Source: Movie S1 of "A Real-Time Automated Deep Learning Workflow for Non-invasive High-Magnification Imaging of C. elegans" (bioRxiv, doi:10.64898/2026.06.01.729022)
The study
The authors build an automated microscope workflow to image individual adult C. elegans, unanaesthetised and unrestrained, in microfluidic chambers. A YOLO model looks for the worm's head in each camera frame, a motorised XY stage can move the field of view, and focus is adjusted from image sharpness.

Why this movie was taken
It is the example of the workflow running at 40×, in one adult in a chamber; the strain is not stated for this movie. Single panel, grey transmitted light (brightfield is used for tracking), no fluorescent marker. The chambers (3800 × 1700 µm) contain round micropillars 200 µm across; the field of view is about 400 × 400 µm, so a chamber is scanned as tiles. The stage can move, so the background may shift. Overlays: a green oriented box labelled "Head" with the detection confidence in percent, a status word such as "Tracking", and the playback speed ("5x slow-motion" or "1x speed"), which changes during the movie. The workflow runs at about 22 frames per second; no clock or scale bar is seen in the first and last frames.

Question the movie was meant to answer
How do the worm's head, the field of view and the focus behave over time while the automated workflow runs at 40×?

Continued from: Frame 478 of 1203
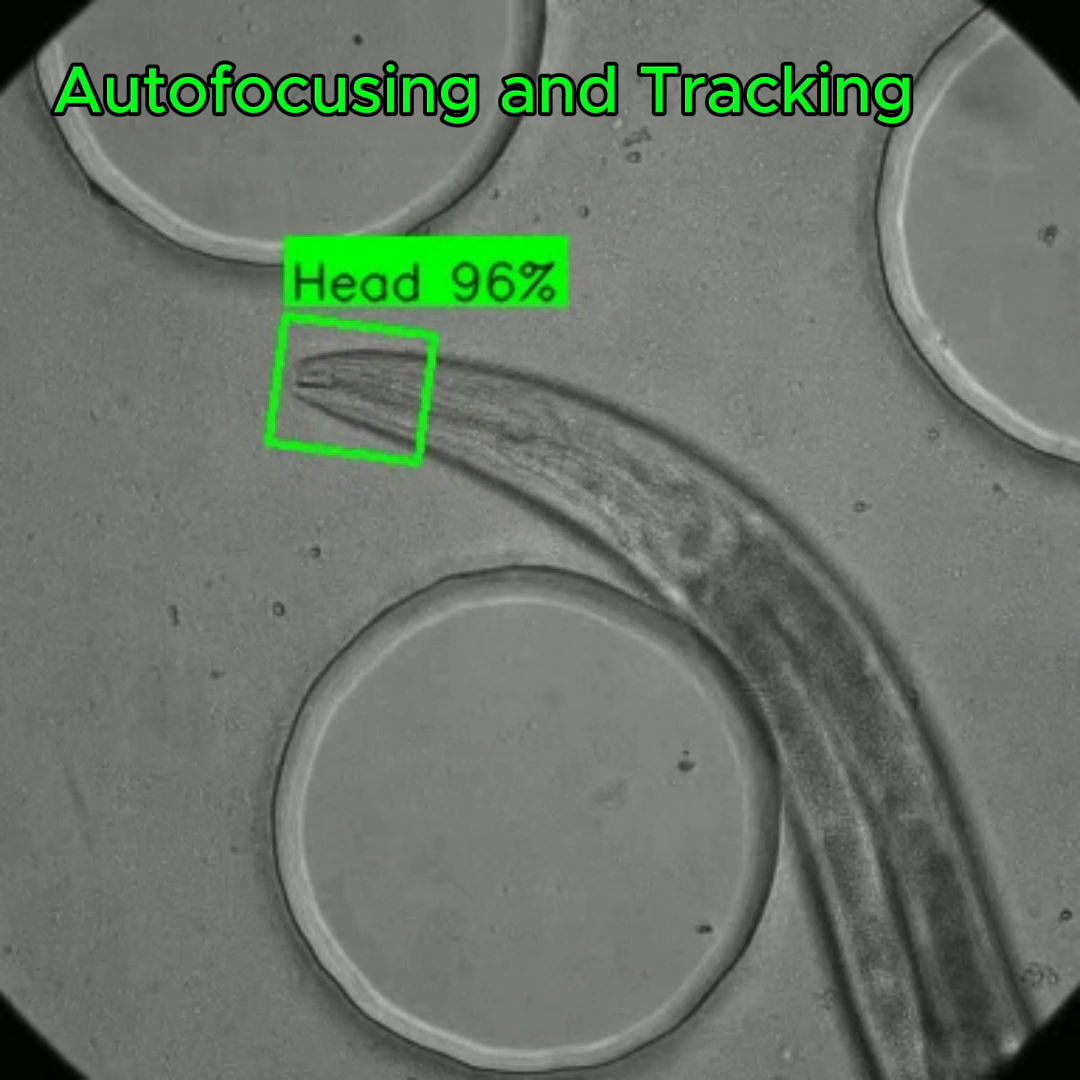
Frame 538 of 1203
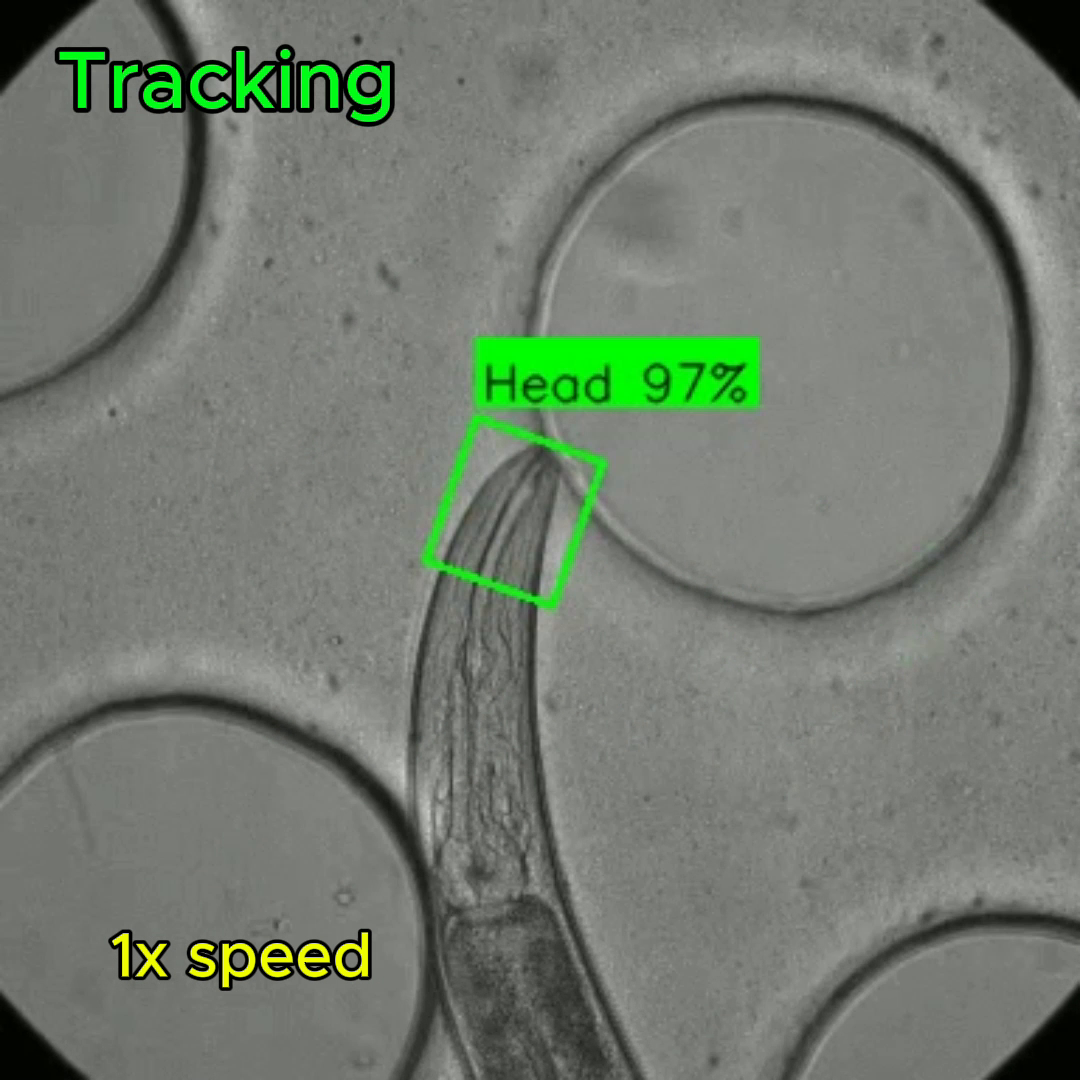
The worm first continues forward, then reverses and turns its head toward another pillar. Measured against the post, the front of the intestine advances about 40 µm as the head curls over it, then slides back roughly 120 µm along nearly the same track. Late in this withdrawal the head swings away from the post, carrying its tip some 230 µm, to rest at the neighbouring pillar's edge.

In other work, reversals are driven by backward command interneurons and A-type motor neurons, and a turn afterwards redirects the animal. Here a dorsal-ventral switch in neck muscle contraction probably makes the swing. The withdrawal begins before the nose reaches the new pillar, so only contact with the first post could have prompted it, and a spontaneous reversal would look the same.

The status now reads only "Tracking". At that change the pillar rims blur as the pharynx sharpens, resolving the terminal bulb and the square front of the intestine, so focus now suits the worm. The stage shifts once then and recentres the head again after the swing, with detection at 95-97%.

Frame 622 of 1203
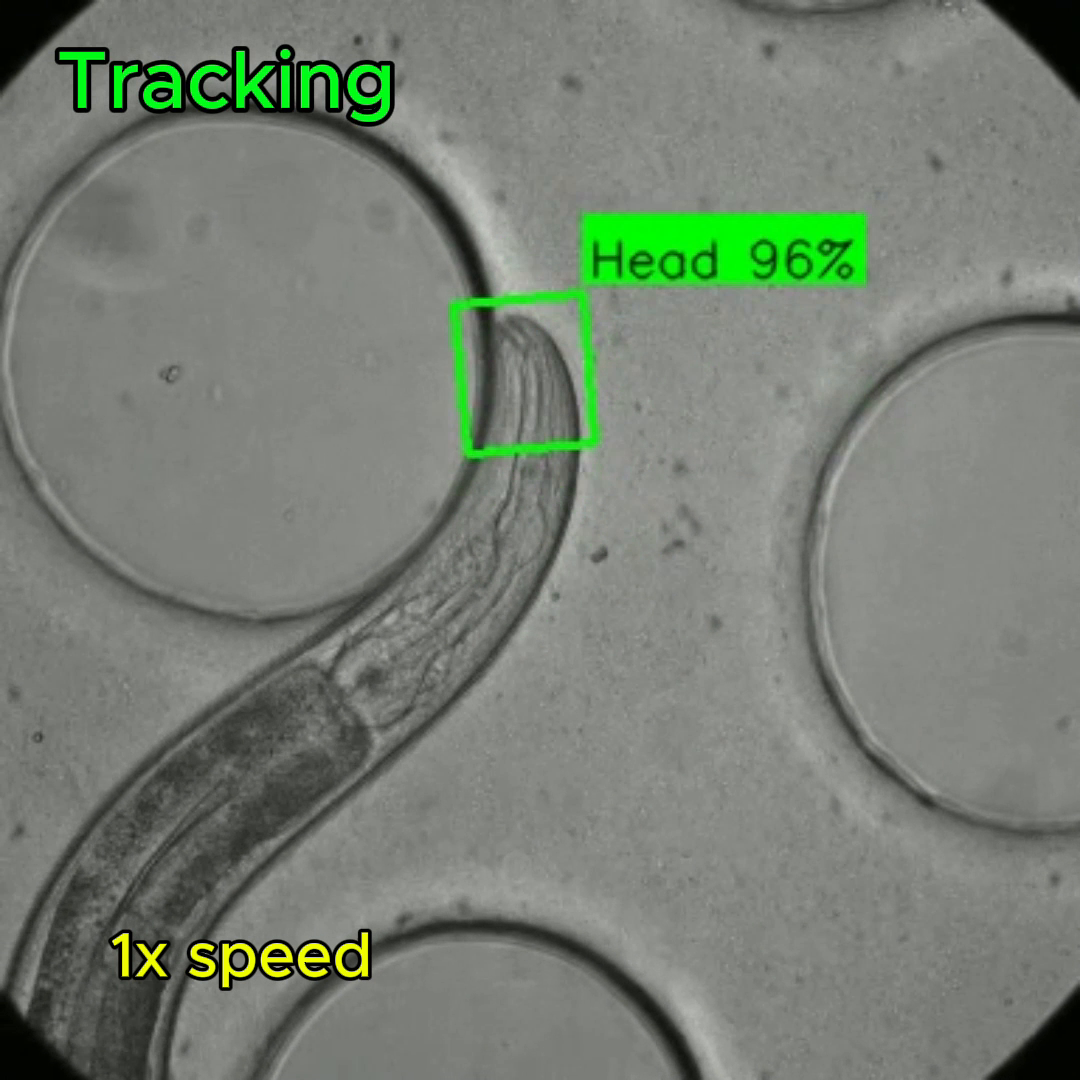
The worm backs up once more, turns its head toward a new gap, and crawls forward in its first sustained run. Measured against the pillars, the front of the intestine advances about 40 µm as the head leaves the neighbouring post, then slides back about 100 µm. The head next swings to the other side and enters the gap beyond, after which the intestine front advances roughly 200 µm. The head bends first one way, then straightens and curls the opposite way around the pillar, leaving the body in an S.

This back-up, bend and run resembles reversal-based reorientation described in other work, where forward drive comes from AVB interneurons and B-type motor neurons. The alternating bends probably push against the posts, as worms in liquid-filled post arrays do [PMC2430527], though force is not visible.

The stage needs five recentrings to follow the head into the new gap, some while the nose is close to leaving the view, with detection at 94-97%. The tip softens before the turn while the neck stays sharper, so the head probably tilted out of the focal plane. The terminal bulb and gut lumen are now clear.

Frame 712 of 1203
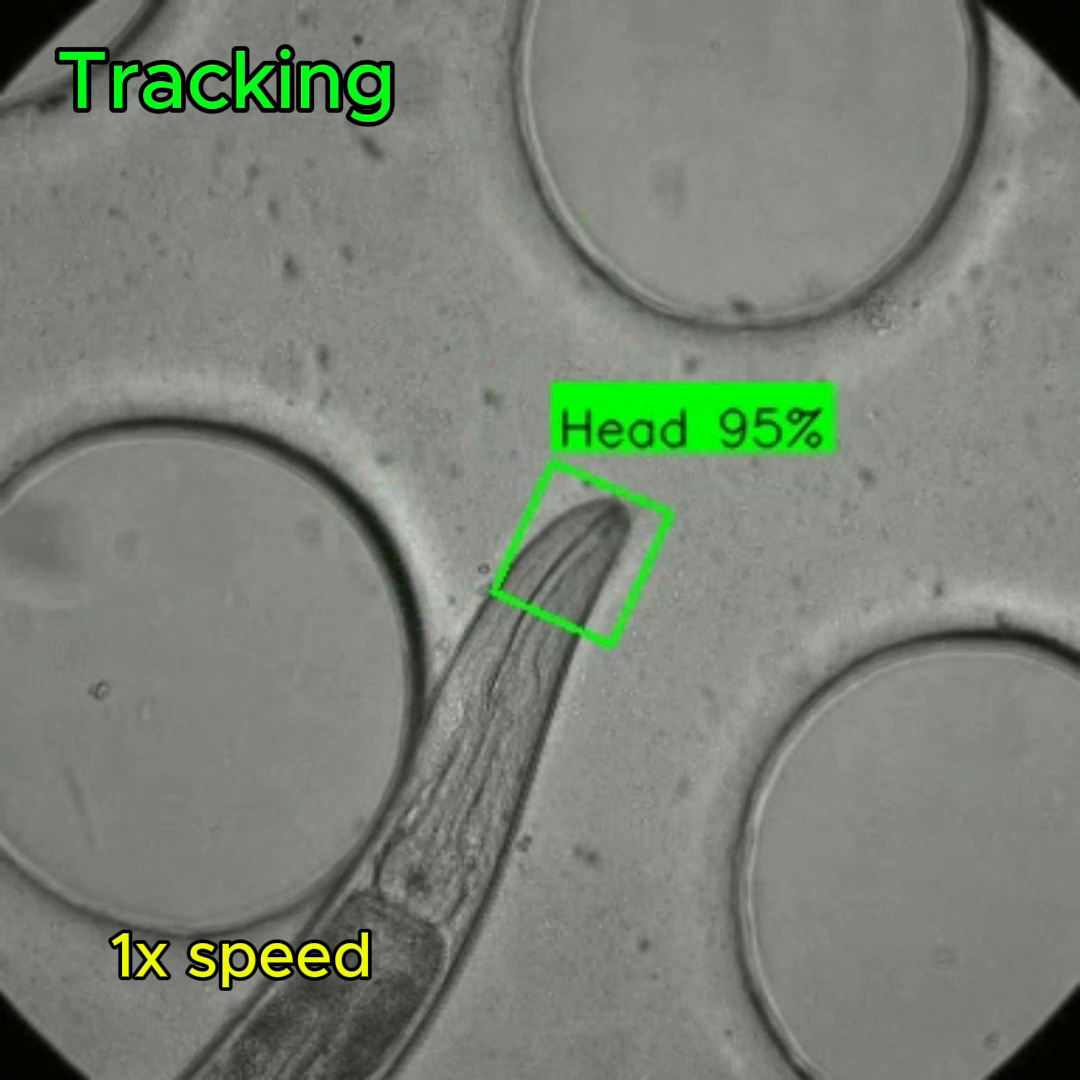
The worm's run gives way to halting progress, with its body rocking back and forth as the head searches between the pillars. Measured against the pillar, the front of the intestine advances about 30 µm, slips back about 50 µm, gains about 70 µm, slips back nearly 50 µm, and advances some 60 µm, ending about 60 µm ahead of the start.

The head repeatedly curls along the post and swings out across the gap. Each gain goes with a curl and the two larger slips with outward swings, so these are probably two phases of one bending cycle, with the post as pivot, rather than separate decisions to advance or retreat. In other work, SMD motor neurons promote head bending [PMC4854516], and alternating drive to dorsal and ventral neck muscles is probably acting here. On its outward swings the nose nears the neighbouring pillar but stops some 20-40 µm short, so touch there does not explain the slips.

By the end the neck has straightened into open fluid and the stage has recentred the head. Detection stays at 95-97%, and the terminal bulb, with a dark spot that is probably its grinder, remains visible; pumping is still unresolved.

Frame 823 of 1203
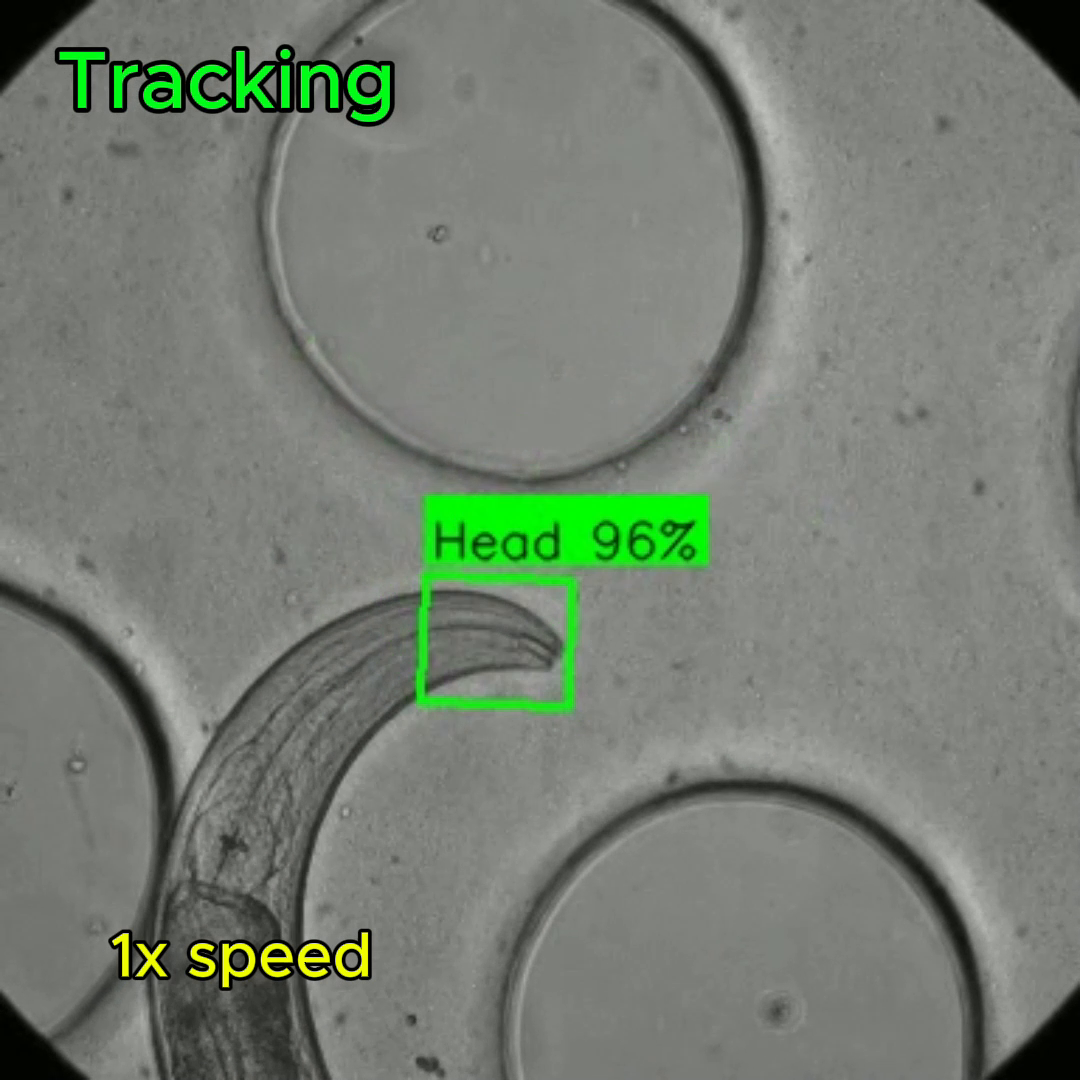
The worm abandons its forward progress and makes the longest net withdrawal yet. Measured against the pillars, the front of the intestine slides back about 85 µm, pauses with a slight forward shift while the head lies along the post, then retreats about 170 µm more in two legs, some 260 µm in all. The nose was in open fluid at the start, so no nose touch is seen to prompt the first slide. Between the last two legs, however, the nose swings in to the rim of the pillar it had passed, and the retreat then resumes, so contact may have helped prolong it. Sustained drive from the backward circuit noted earlier probably carries the body wave toward the head, though most of the trunk is out of view.

Once the retreat stalls, the nose meets the rim again, then swings about 80 µm away as the neck curls deeply. In other work, long reversals often lead into sharp turns, so this may be the start of a reorientation; a simple head sweep would look the same.

The stage follows in two recentrings, with detection at 94-97%. The terminal bulb's dark spot now looks star-shaped, strengthening the grinder reading.

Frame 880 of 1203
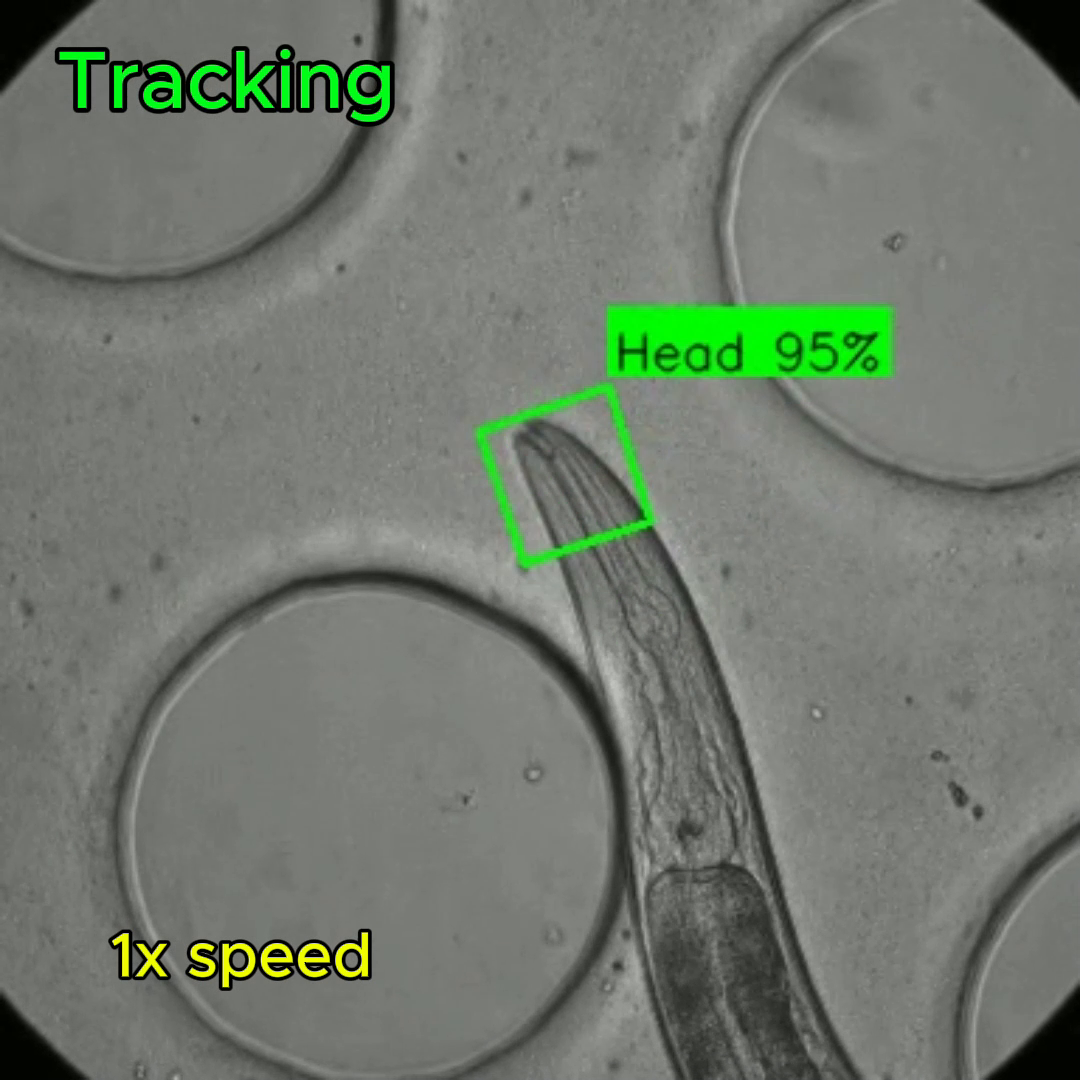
The worm's deep head curl does not develop into a sharp turn; the neck straightens and the animal moves forward before withdrawing and redirecting its head. Measured against the pillars, the front of the intestine advances about 100 µm as the head crosses the gap and lies along the far post. The neck then presses close to that rim while the tip bends beyond it. The worm next slides back about 65 µm, and its front end swings across to the first post, ending only about 15-20 µm ahead of its start.

The nose sweeps about 300 µm in total, finishing in a different gap. A switch of contraction between dorsal and ventral neck muscles probably drives this swing, with the trunk bending too. Contact with the post could have prompted the withdrawal, but spontaneous search remains possible.

The tip softens at times while the neck stays sharp, suggesting tilt. The grinder remains visible, and a rounded swelling midway along the pharynx is probably its metacorpus. Detection holds at 94-97% through one recentring.

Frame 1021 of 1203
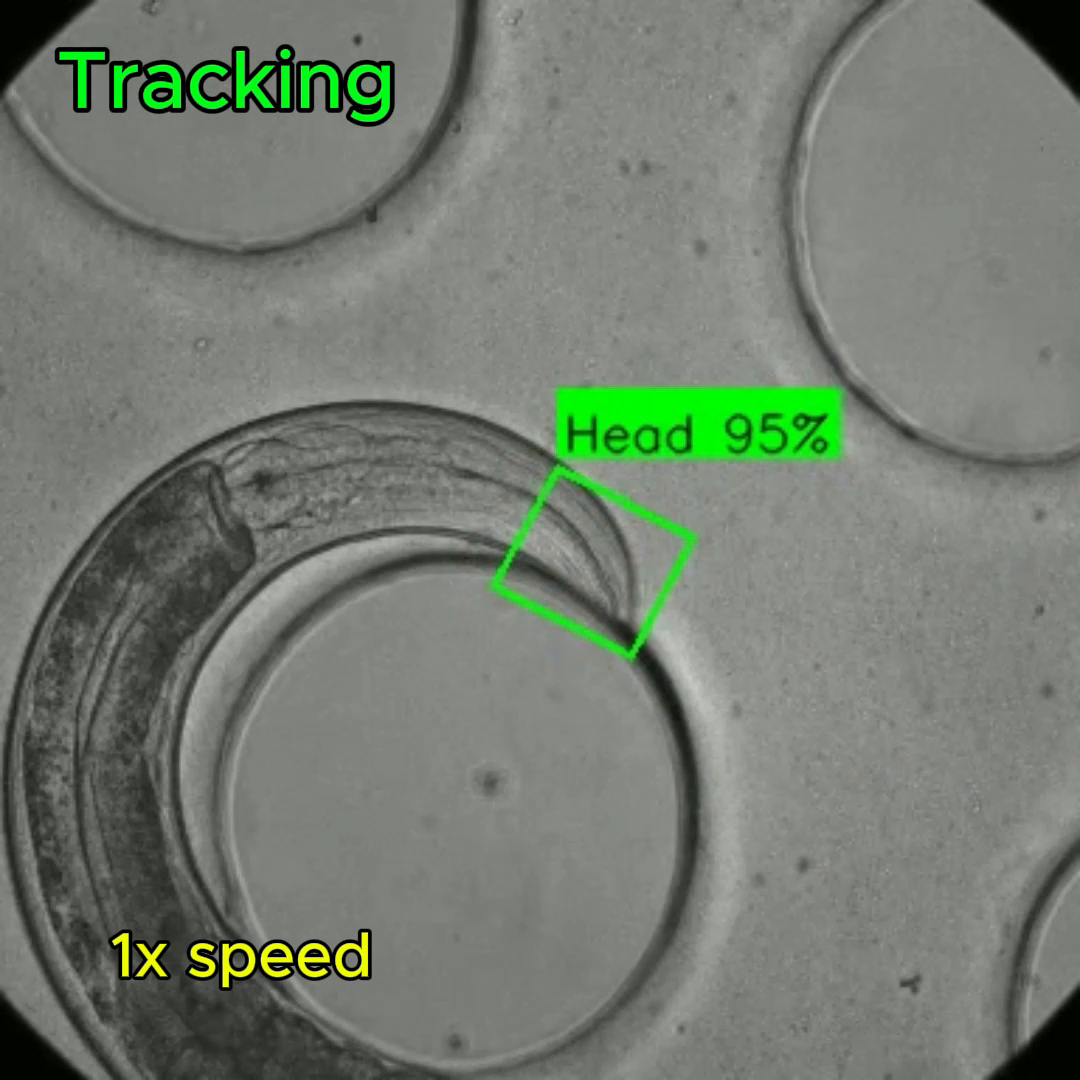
The worm ends its halting search with a reorientation and a run around a new pillar. It first advances about 65-70 µm along the first post, head curled over it, slips back about 40 µm as the nose swings to the neighbouring rim, then gains about 50 µm as the head returns. Reaching that rim is thus followed by renewed advance, so touch does not reliably trigger withdrawal here.

The worm next backs up about 105 µm, bends its neck the opposite way, and carries the bend into the next gap. The front of the intestine then advances roughly 150 µm, and the body wraps around the next pillar with the nose at its rim. Sustained contraction on the inner side, probably steered by the head and carried backward by the forward circuit, would make this C-shape, with the post as support.

This repeats the earlier back-up, bend and run. The stage shifts about 300 µm to follow, detection holds at 95-97%, and the grinder and gut lumen stay sharp.

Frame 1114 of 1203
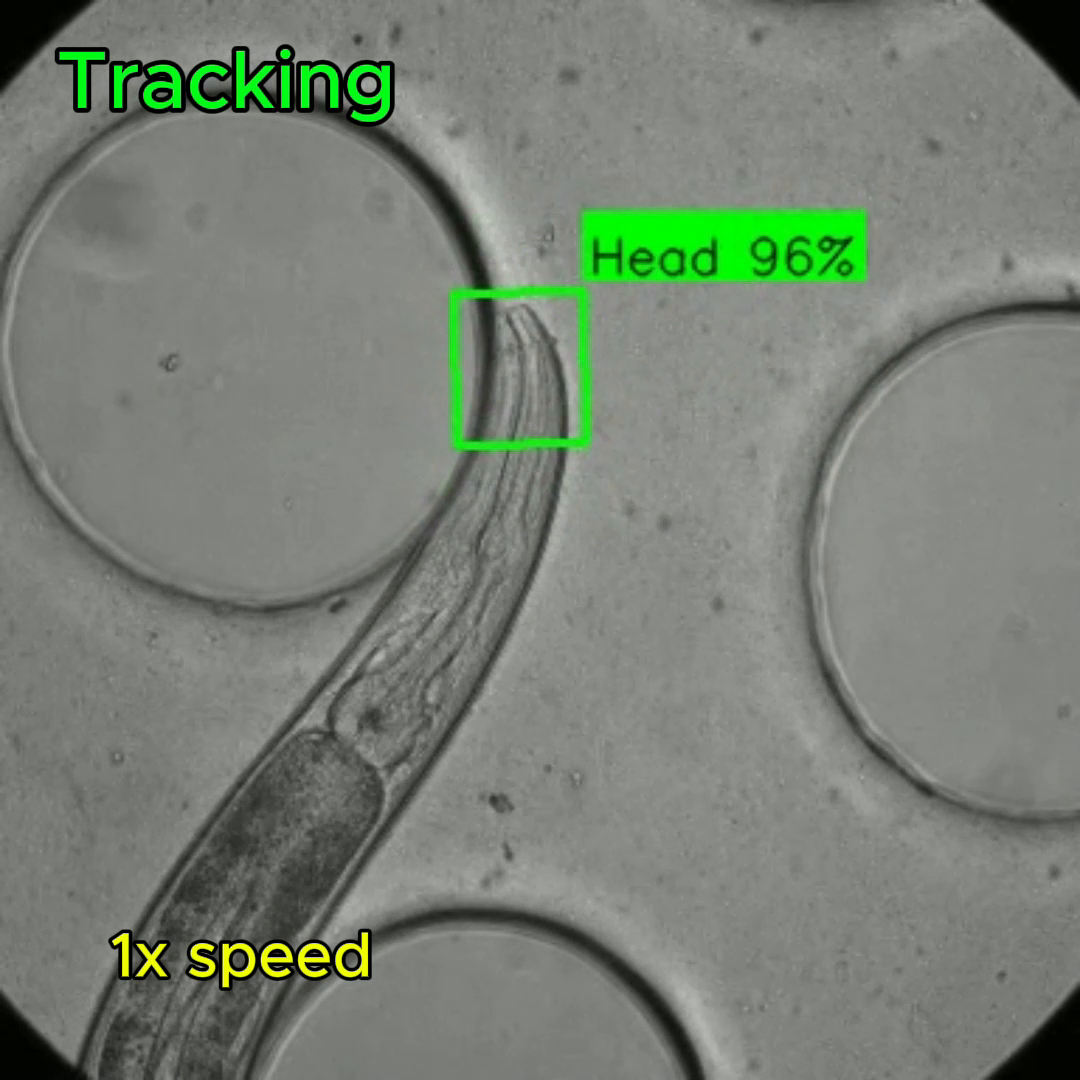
The worm unwinds its C-shaped bend and passes into the gap beyond, curling its head the opposite way around the neighbouring pillar. The nose first lifts off the old post by about 160 µm while the front of the intestine barely moves, so neck bending leads. The neck then straightens toward the new post, and after a pause in which the trunk may slip back 10-20 µm, the intestine front advances, ending about 60 µm ahead of its start. Neck contraction has probably switched from one side to the other, while the rear still follows the old pillar, giving an S.

The nose comes to lie along the new rim, yet the worm keeps advancing, again weakening touch as a sufficient trigger for withdrawal.

The tip looks blunt while curled, with a dark spot in open fluid that may be the mouth seen obliquely, then the mouth lines sharpen again; this fits head tilt. One recentring of about 150 µm follows the head, with detection at 94-97%.

